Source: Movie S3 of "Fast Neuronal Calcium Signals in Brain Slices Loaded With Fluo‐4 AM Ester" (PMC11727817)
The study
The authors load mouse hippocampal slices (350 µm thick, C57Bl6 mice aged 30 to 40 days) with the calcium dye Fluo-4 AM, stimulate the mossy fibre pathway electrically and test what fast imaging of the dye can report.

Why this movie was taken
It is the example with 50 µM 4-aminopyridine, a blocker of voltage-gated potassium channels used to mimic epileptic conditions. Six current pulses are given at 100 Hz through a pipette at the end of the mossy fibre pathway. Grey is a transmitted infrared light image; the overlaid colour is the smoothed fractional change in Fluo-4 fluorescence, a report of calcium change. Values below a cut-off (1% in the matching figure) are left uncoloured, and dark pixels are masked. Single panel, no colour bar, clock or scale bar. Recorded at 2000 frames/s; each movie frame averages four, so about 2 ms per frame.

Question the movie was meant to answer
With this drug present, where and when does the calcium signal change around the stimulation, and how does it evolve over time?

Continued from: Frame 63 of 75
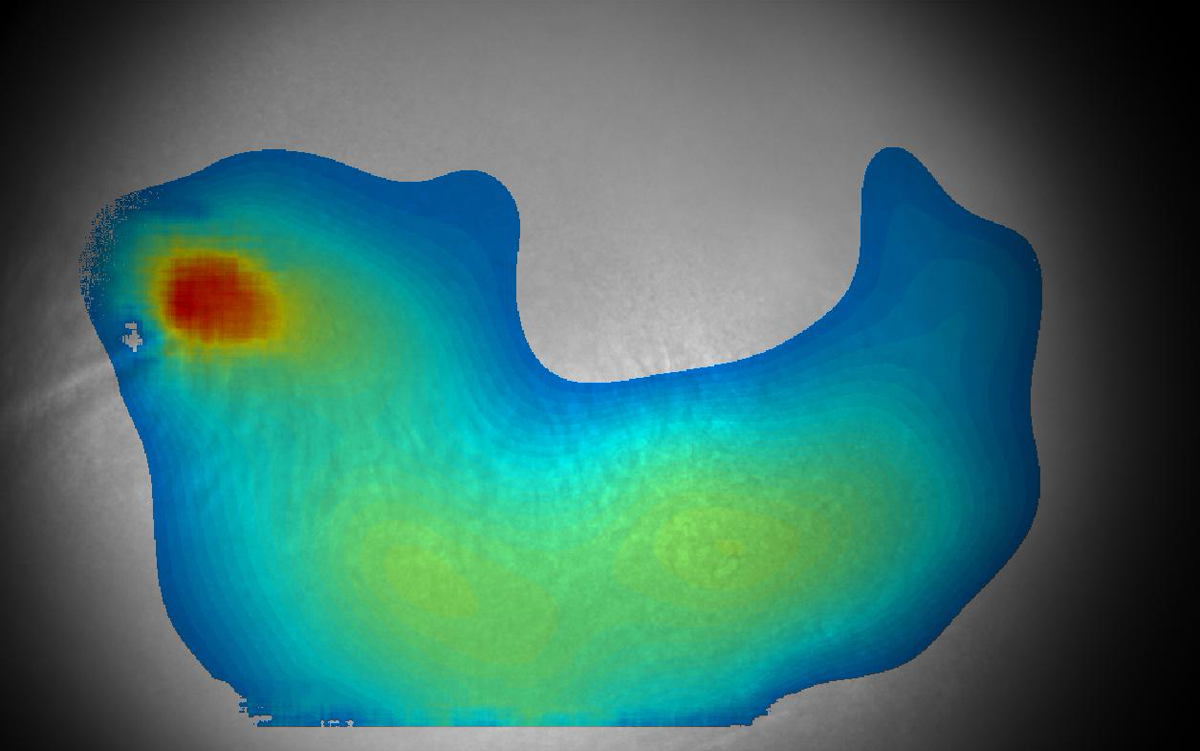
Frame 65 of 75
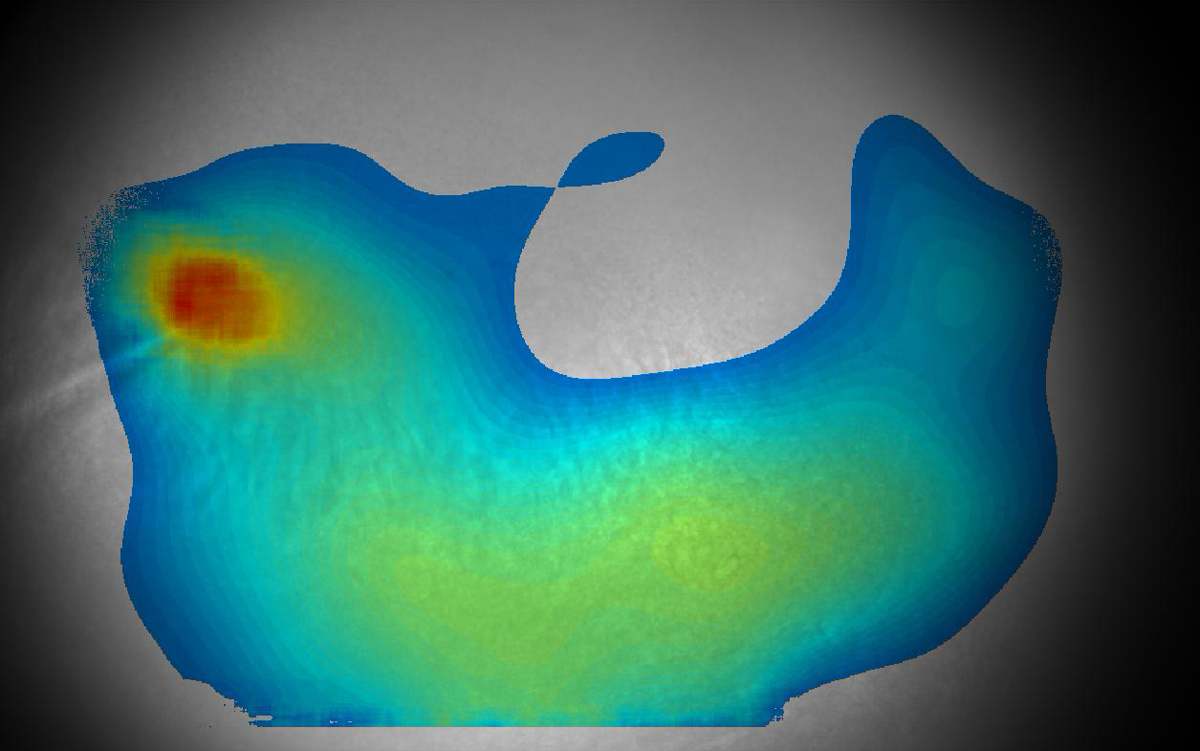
Pyramidal cells or their dendrites in the far extension now form an activity centre of their own. Fluo-4 fluorescence there first strengthens as a ridge continuous with the third peak, then closes into a weak separate maximum within 4 ms. Signal spilling over from the stronger third peak should fall off smoothly, so this favours local calcium entry, probably driven by recurrent excitation with 4-aminopyridine boosting release. The extension lengthens mostly in the first 2 ms and then barely moves, while brightening behind its tip continues. Dim baseline fluorescence near the field edge could still distort a fractional change.

Nearer the pipette, the second centre and third peak merge into a broad plateau, suggesting widely shared firing. Calcium at the stimulated fibres fades, mainly in the last 2 ms, so the recovery I noted was again brief. The bulge toward radiatum grows, then pinches into a thin loop, so its outline is probably threshold noise over a weak dendritic response. The convex margin near the pipette also moves outward again, which makes it unreliable as a measure of recruitment.

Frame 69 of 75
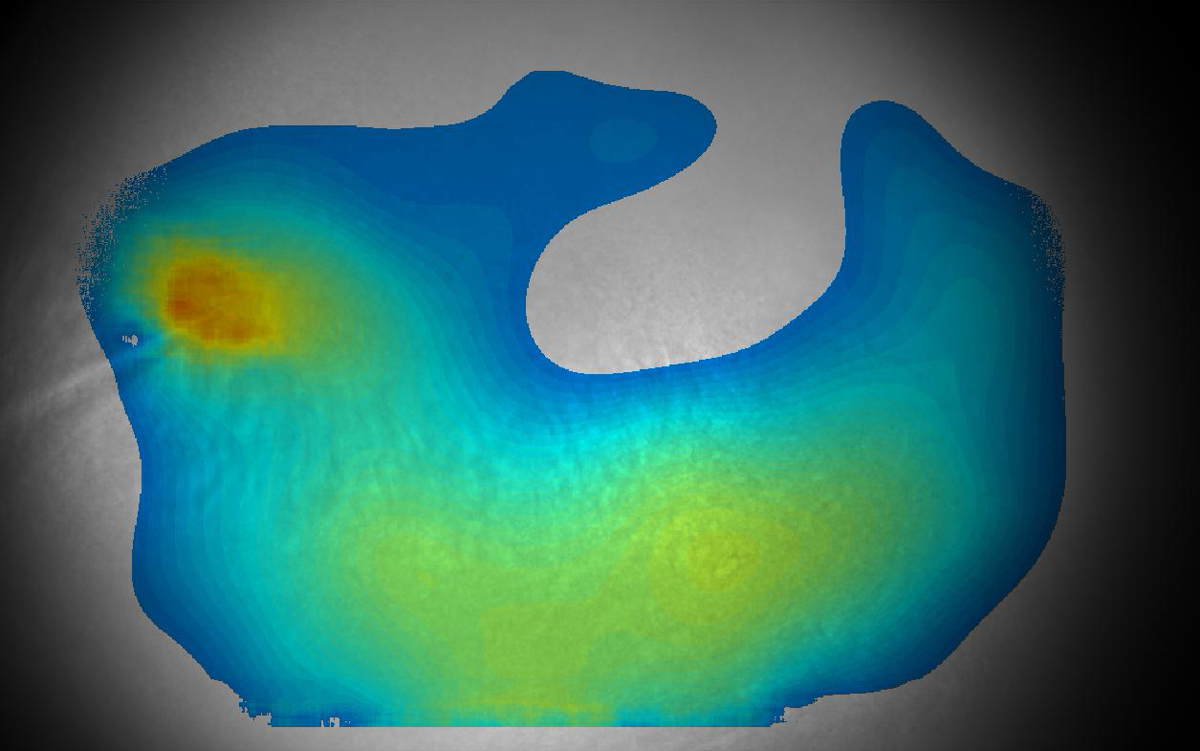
Tissue on the concave side, probably stratum radiatum, is now joining the response more convincingly. Over 8 ms the thin loop fills into a broad lobe, and in the last two frames a faint maximum of its own holds its place. I was therefore too quick to call its outline mostly threshold noise. Pyramidal cell apical dendrites, or the recurrent axons synapsing on them, may be taking in calcium there, though the signal is barely above the cut-off and its tip still shifts back and forth.

The pyramidal population is near a plateau. Fluo-4 fluorescence in the third peak gains modestly in every step, a little more in the first 4 ms than in the last, while the second centre shows no lasting rise. The stimulated fibres keep losing calcium, with a brief partial rebound near 6 ms, so the population's response still outlasts its input.

The far extension's separate maximum disappears within 2 ms, so I no longer count it as an independent activity centre; its tip barely advances.

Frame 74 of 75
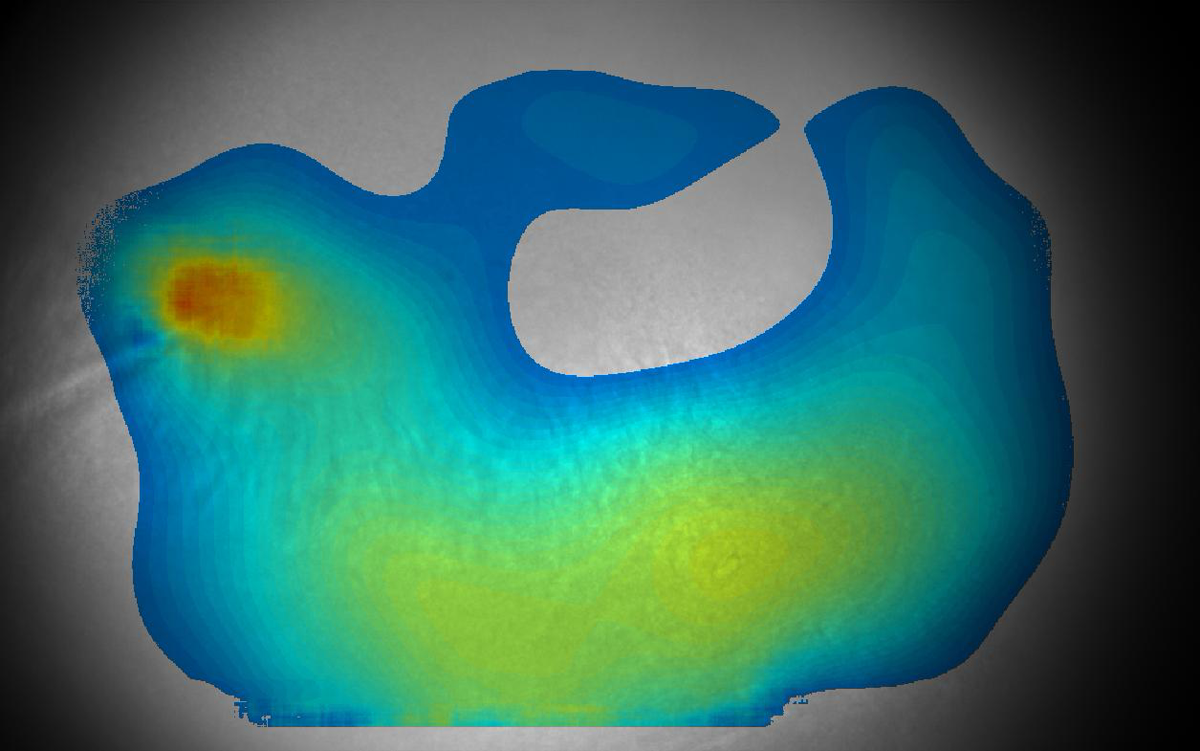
Pyramidal cells are holding a near-maximal response about 60 ms after the last clear stimulus-locked surge, with no sign of recovery before the recording ends. Over 10 ms, Fluo-4 fluorescence in the third peak still creeps upward and the plateau around the second centre gains slightly, while the far extension barely advances. Continued recurrent firing, with 4-aminopyridine boosting release, could sustain this, but slow calcium clearance and dye unbinding could also hold the signal up after firing slows.

At the stimulated fibres, calcium only fluctuates, so the steady loss I described has paused.

The weak response in probable radiatum keeps an internal maximum throughout, which supports a real calcium rise in apical dendrites or axons. Its link to the far extension forms within 2 ms and later breaks, and its link toward the pipette also opens and closes, so neither shows a travelling wave; slow fluorescence drift could also contribute. Tissue between this lobe and the cell band stays below the cut-off, so even now the response is extensive but uneven.

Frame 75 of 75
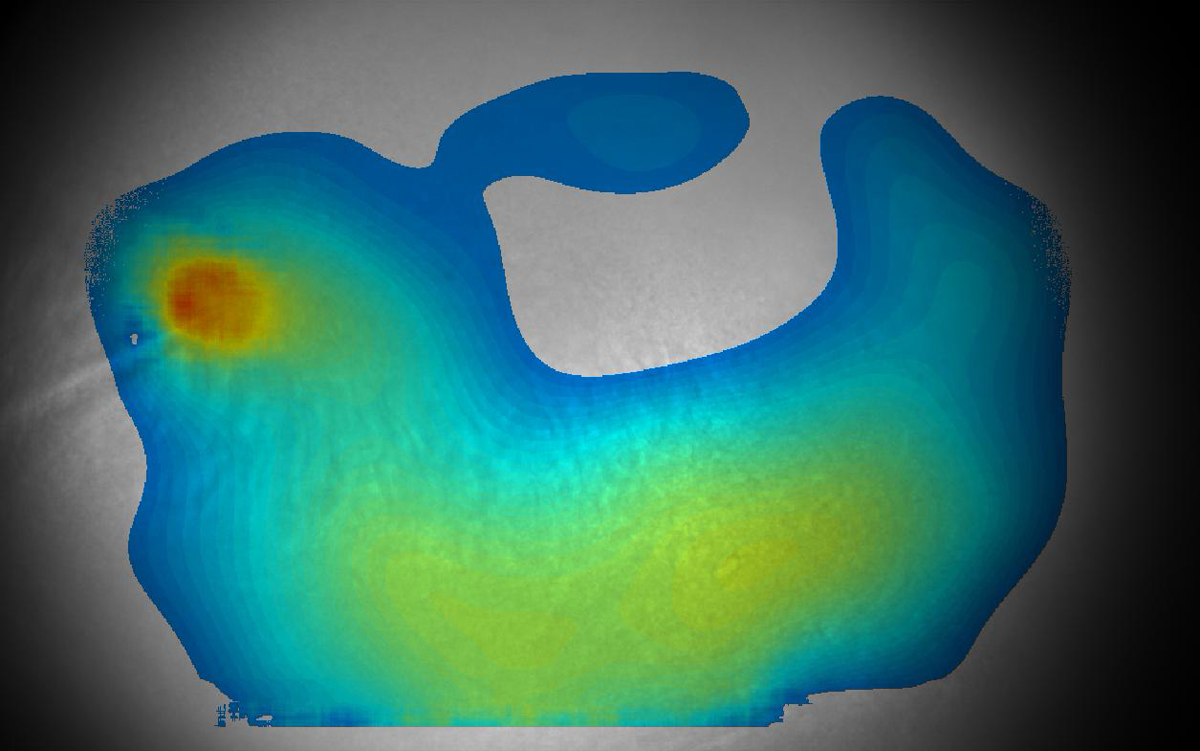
The pyramidal cell population ends the recording still holding its calcium plateau, with no recovery under way. In these last 2 ms, Fluo-4 fluorescence around the second centre and third peak stays near its maximum, and the stimulated fibres at the pipette hold a similar level, so neither a new pulse nor a collapse of the response is visible.

Only the weak fringe changes. The lobe in probable radiatum shrinks, its internal maximum contracts, and the gap separating it from the far extension widens as both edges draw back. Such small reversals near the cut-off have come and gone before, so they need not mean that dendrites or axons there are clearing calcium.

Overall, mossy fibre stimulation led to a delayed pyramidal cell response that spread along the band and outlasted the stimulus-locked surges. Recurrent excitation enhanced by 4-aminopyridine is the likely cause, but without a drug-free comparison this movie cannot show how much the drug contributed, nor separate continued firing from slow calcium clearance.

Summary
In probable CA3, mossy fibres excite pyramidal cells, which excite one another through recurrent collaterals. 4-Aminopyridine prolongs spikes and so should boost glutamate release. Fluo-4 showed no response above the cut-off until about 32 ms, when calcium rose at the pipette tip; by 40 ms it followed the dendritic edge, probably in mossy fibre boutons, with some dendrites contributing. Six steps about 10 ms apart, from 32 to 80 ms, match the six pulses at 100 Hz. From about 54 ms the signal crossed the pyramidal layer. It travelled along the band from about 76 ms with brief pauses, and a peak separate from the pipette closed there by about 96 ms. The cells kept gaining calcium while the stimulated fibres faded by roughly 30%, and by about 120 ms a more distant peak matched the nearer one. The population was near a plateau at 148 ms, without recovery. Recurrent firing probably drove this, but lingering mossy fibre release, slow calcium clearance and dye kinetics could have prolonged it.

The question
The movie answers where and when calcium changes clearly within its detection limits, but how it evolves only partly. The signal begins at the pipette (frame 17), enters the pyramidal layer (27–39), extends along it (38–51), and becomes as strong in the distant cells as in the nearer ones (60–61). A weak response in probable radiatum appears last (65–75). The end of the response is not recorded. A fixed cut-off and heavy smoothing make front speeds unreliable, and the tip reaches the top of the display range around frames 41–44. The far end of the band cannot be assigned to a field; with the pipette at this site, related work imaged the end of CA3 and much of CA1 (PMC13167447). The paper's other two movies, from what look like different slices, are only a loose comparison. In Movie S1 calcium stays mainly beside the pipette and falls by about 40% from its peak, while in Movie S2 the whole band rises almost together and then declines by about 15%. So Fluo-4 signals can fall within such a recording, but this movie alone cannot show 4-aminopyridine's contribution. Two other files carry the labels S1 and S2, which by elimination supports this being S3, without proving it.

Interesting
First, the distant pyramidal peak overtakes the nearer one (frames 61–75), though by less than a tenth. Those cells may have denser recurrent input or weaker inhibition. I am confident of the order, less of the cause, because dye loading affects peak size. Moving the pipette to the other end, then cutting the band between the peaks, with voltage imaging, would test it.

Second, the response is strongest toward the convex side of the cell layer and reaches probable oriens as far as the usable field allows, while tissue between the cell band and the late radiatum lobe stays below the cut-off. Recurrent synapses on basal dendrites may dominate, with calcium entering apical dendrites only patchily. Confidence is low to moderate, since the lobe is faint and the field edge hides the outer limit in oriens. Calcium indicators confined to pyramidal cells, with glutamate receptors blocked locally in each layer, would help.

Third, calcium at the stimulated fibres remains well above the cut-off more than 60 ms after the last surge. Slow clearance alone could explain it: in single mossy fibre boutons, dye-reported calcium decays with a time constant near 490 ms and transmitter release continues after a train (PMC7685170). Pyramidal firing re-exciting nearby dendrites, or boutons firing on their own in 4-aminopyridine (PMC11256220), could add to it. The persistence is clear, its source is not. Blocking glutamate receptors during longer recordings would separate bouton from network causes.

